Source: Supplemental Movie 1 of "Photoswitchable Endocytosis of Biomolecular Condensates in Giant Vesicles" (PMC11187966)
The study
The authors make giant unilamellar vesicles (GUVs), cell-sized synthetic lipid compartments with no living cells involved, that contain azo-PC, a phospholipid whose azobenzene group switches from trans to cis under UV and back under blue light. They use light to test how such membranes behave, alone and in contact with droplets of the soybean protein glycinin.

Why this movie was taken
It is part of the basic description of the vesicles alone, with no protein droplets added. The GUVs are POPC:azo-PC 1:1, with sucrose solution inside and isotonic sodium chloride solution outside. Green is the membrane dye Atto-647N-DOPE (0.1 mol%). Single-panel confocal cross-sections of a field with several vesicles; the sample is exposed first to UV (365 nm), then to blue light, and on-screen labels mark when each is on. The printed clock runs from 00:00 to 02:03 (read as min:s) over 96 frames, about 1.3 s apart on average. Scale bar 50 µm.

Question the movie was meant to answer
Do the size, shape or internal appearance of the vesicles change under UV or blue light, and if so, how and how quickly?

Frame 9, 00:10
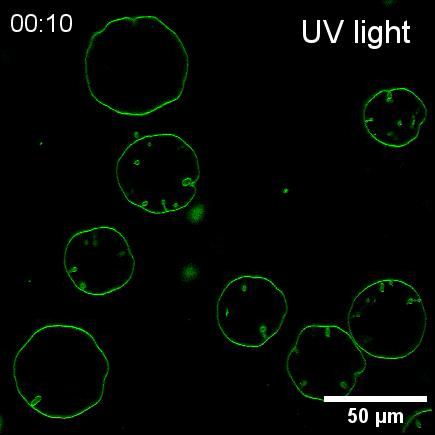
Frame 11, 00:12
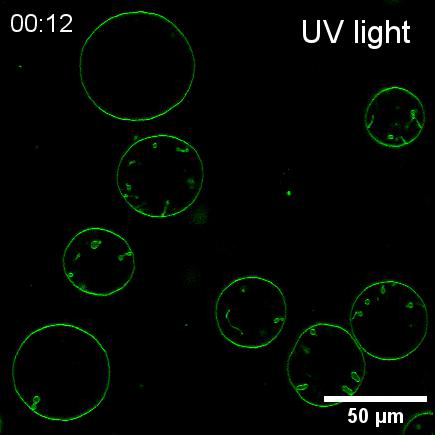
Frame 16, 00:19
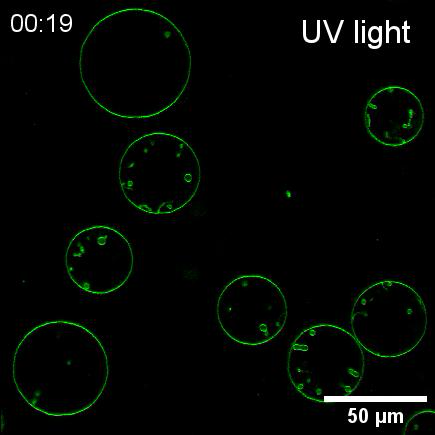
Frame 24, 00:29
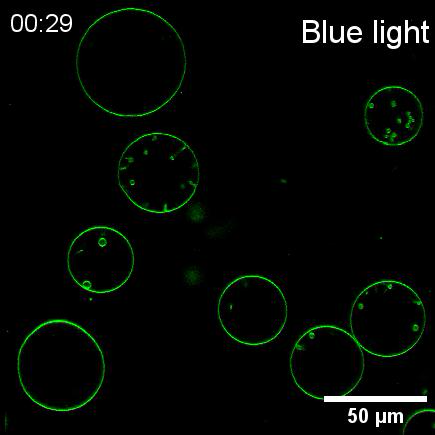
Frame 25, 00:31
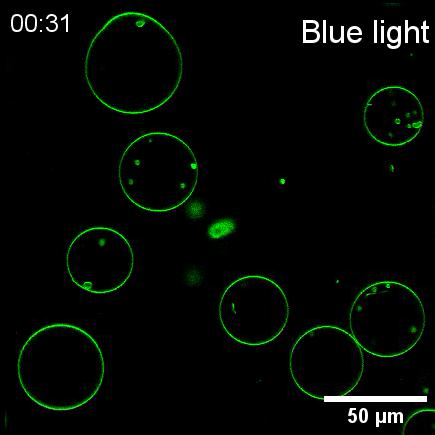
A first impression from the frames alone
Out-of-focus bodies fade under UV and come back under blue light in both cycles. Seen: two hazy discs are clear through 00:10, become almost invisible within a few seconds of UV, return at about 00:29 to 00:31 with blue, fade again after 01:07, and at least one returns by 01:44. The nearer one looks distorted at 00:10 and 01:06, at UV onset. Inference: they may be caps of small vesicles just below the plane; if they flatten when cis azo-PC slackens them, their tops move out of the optical section. This would be independent support for the flattening inferred from the widening of the two largest vesicles. Walls also look dimmer under UV, so a general drop in dye signal could explain part of it.

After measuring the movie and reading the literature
Hazy vesicle discs fade in UV, partly return
Two hazy discs, probably the tops of small vesicles just outside the focal slice, almost vanish within seconds each time UV loosens the light-sensitive membranes and partly return under blue light; a change of vesicle shape or height is likely, but a focus drift seen under UV in the authors' other movies may contribute, and no side view exists to decide.

No side view or focus reference exists for this movie, so neither flattening nor cap position can be shown. What can be shown is a strong, repeated fade that dimming does not explain.

UV makes azo-PC membranes larger in area. A vesicle with sealed contents cannot gain volume in seconds, so the extra area goes into ripples, tubes or a flatter shape. The question is whether two hazy discs report the flatter shape.

Both discs fade in both UV periods, four falls of four. Relative to just before UV they drop to 0.06 and 0.10, return to 0.70 and 0.41, drop to 0.07 and 0.03, and return to 0.25 and 0.14. In-focus walls fall only to about 0.8. Unlabelled brightness steps show that general dimming would leave the discs at about 0.5-0.7. The fall takes three to five frames, slightly behind the widening of the two largest vesicles; most recovery takes one or two.

Caps leaving the optical section fit this. A vesicle 15% wider at fixed volume must be about 24% lower (arithmetic), and the authors' earlier paper already warns of gravity flattening. But sustained widening is large in only two of eight vesicles. Smaller ones relax, or even shrink, under UV while the discs stay dark. Small vesicles should flatten least, so gravity is not secure; area or volume taken into internal tubes is an alternative.

A second problem appeared in other movies. In Movie S4, 13 smaller protein droplets without the photolipid shrink on average while the largest grows, as if the plane rose about 1 µm, slowly and slowly reversed. Movie S6 droplets also blur, then recover while still labelled UV. Focus drift therefore accompanies UV, and the discs are not independent proof of flattening.

Drift alone is not enough either. In Movie S4 both hazy bodies fade and return, but only one of two is brighter in blue at matched focus beyond the brightness change (2.9 times, walls 1.3; the other 1.4). In the azo-free POPC control hazy bodies persist through UV (stills, one field, by eye).

My conclusion: a membrane-specific change of height or shape is the likelier main cause of the fast part (about 65-70%), gravity flattening specifically about 35-40%, with drift adding and perhaps explaining the incomplete return. Fig 1c already prints the discs present and absent. Deciding test: side-view stacks of azo-PC and POPC vesicles with beads fixed to the glass.

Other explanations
1. Focus shift under UV. Measured in Movie S4: 13 smaller isolated condensates shrink on average to 0.36-0.40 of their area while the largest grows 10% (the second largest is nearly unchanged). A model of spheres on a flat floor fits best with the plane rising 0.9-1.1 µm in about 15-30 s, and 0.35-0.45 µm remaining at the end (the model is approximate). Movie S6: all 3 condensates measured dim and blur after UV onset and recover while the label still reads UV, so the drift need not be simple lamp heating. Against it as the whole cause: in Movie S4 only about a quarter has occurred 2-3 frames after onset and it reverses slowly, while the discs fall in 3-5 frames and return in 1-2; POPC bodies persist. It may explain the incomplete return. Drift in Movie S1 itself is untested: trans radii change -0.7 to +0.4 px after UV1 with mixed sign. As main cause: about 25%.

2. Global dimming: excluded as main cause by the brightness steps. About 2%.

3. Bleaching: excluded by return and wall recovery. Under 1%.

4. Displacement or tumbling: h1 is pushed by vesicle B; h2 has no neighbour and still fades. Contributes to h1.

5. Area or volume lost into inward tubes and buds, lowering caps without gravity. Supported by smaller vesicles relaxing or shrinking under UV, and could give the stepwise incomplete return. About 25%; part of the membrane-specific class.

6. Undulating slack caps: seen at onset, but discs stay dark after walls smooth. Minor.

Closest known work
Nearest: PMC10625111 (opened by keyword passages). Same group, azo-PC vesicles and condenser UV LED. It states that a vesicle looking circular in projection after UV can be flattened by gravity into an oblate shape. Same mechanism; it is a caveat there, and the passages read do not use out-of-focus caps. What is left as new: only the time course of the two discs and its comparison with dimming and focus. PMC11187966 (source, opened): discs visible in Fig 1c, not discussed. PMC6096984 (opened by keyword): light-driven area increase and budding; no match for flattening or gravity terms. PMC9536078 and PMC9780837 (abstracts only): light-changed shape and permeability; height not mentioned.

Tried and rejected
First ring fits and disc positions used y coordinates that included the sheet header: discarded and redone. Free tracking of h1 ran onto the neighbouring wall: replaced by fixed slow paths with the wall masked. Trans-state radii as a focus gauge: mixed signs and jumps of about 0.8-1 px, unusable. Movie S4 condensate areas at fr 34-37 are inflated by blue-laser excitation and were excluded. A third Movie S4 green object was too faint. The brightness exponent was calibrated in Movie S1 and only borrowed for Movie S4.

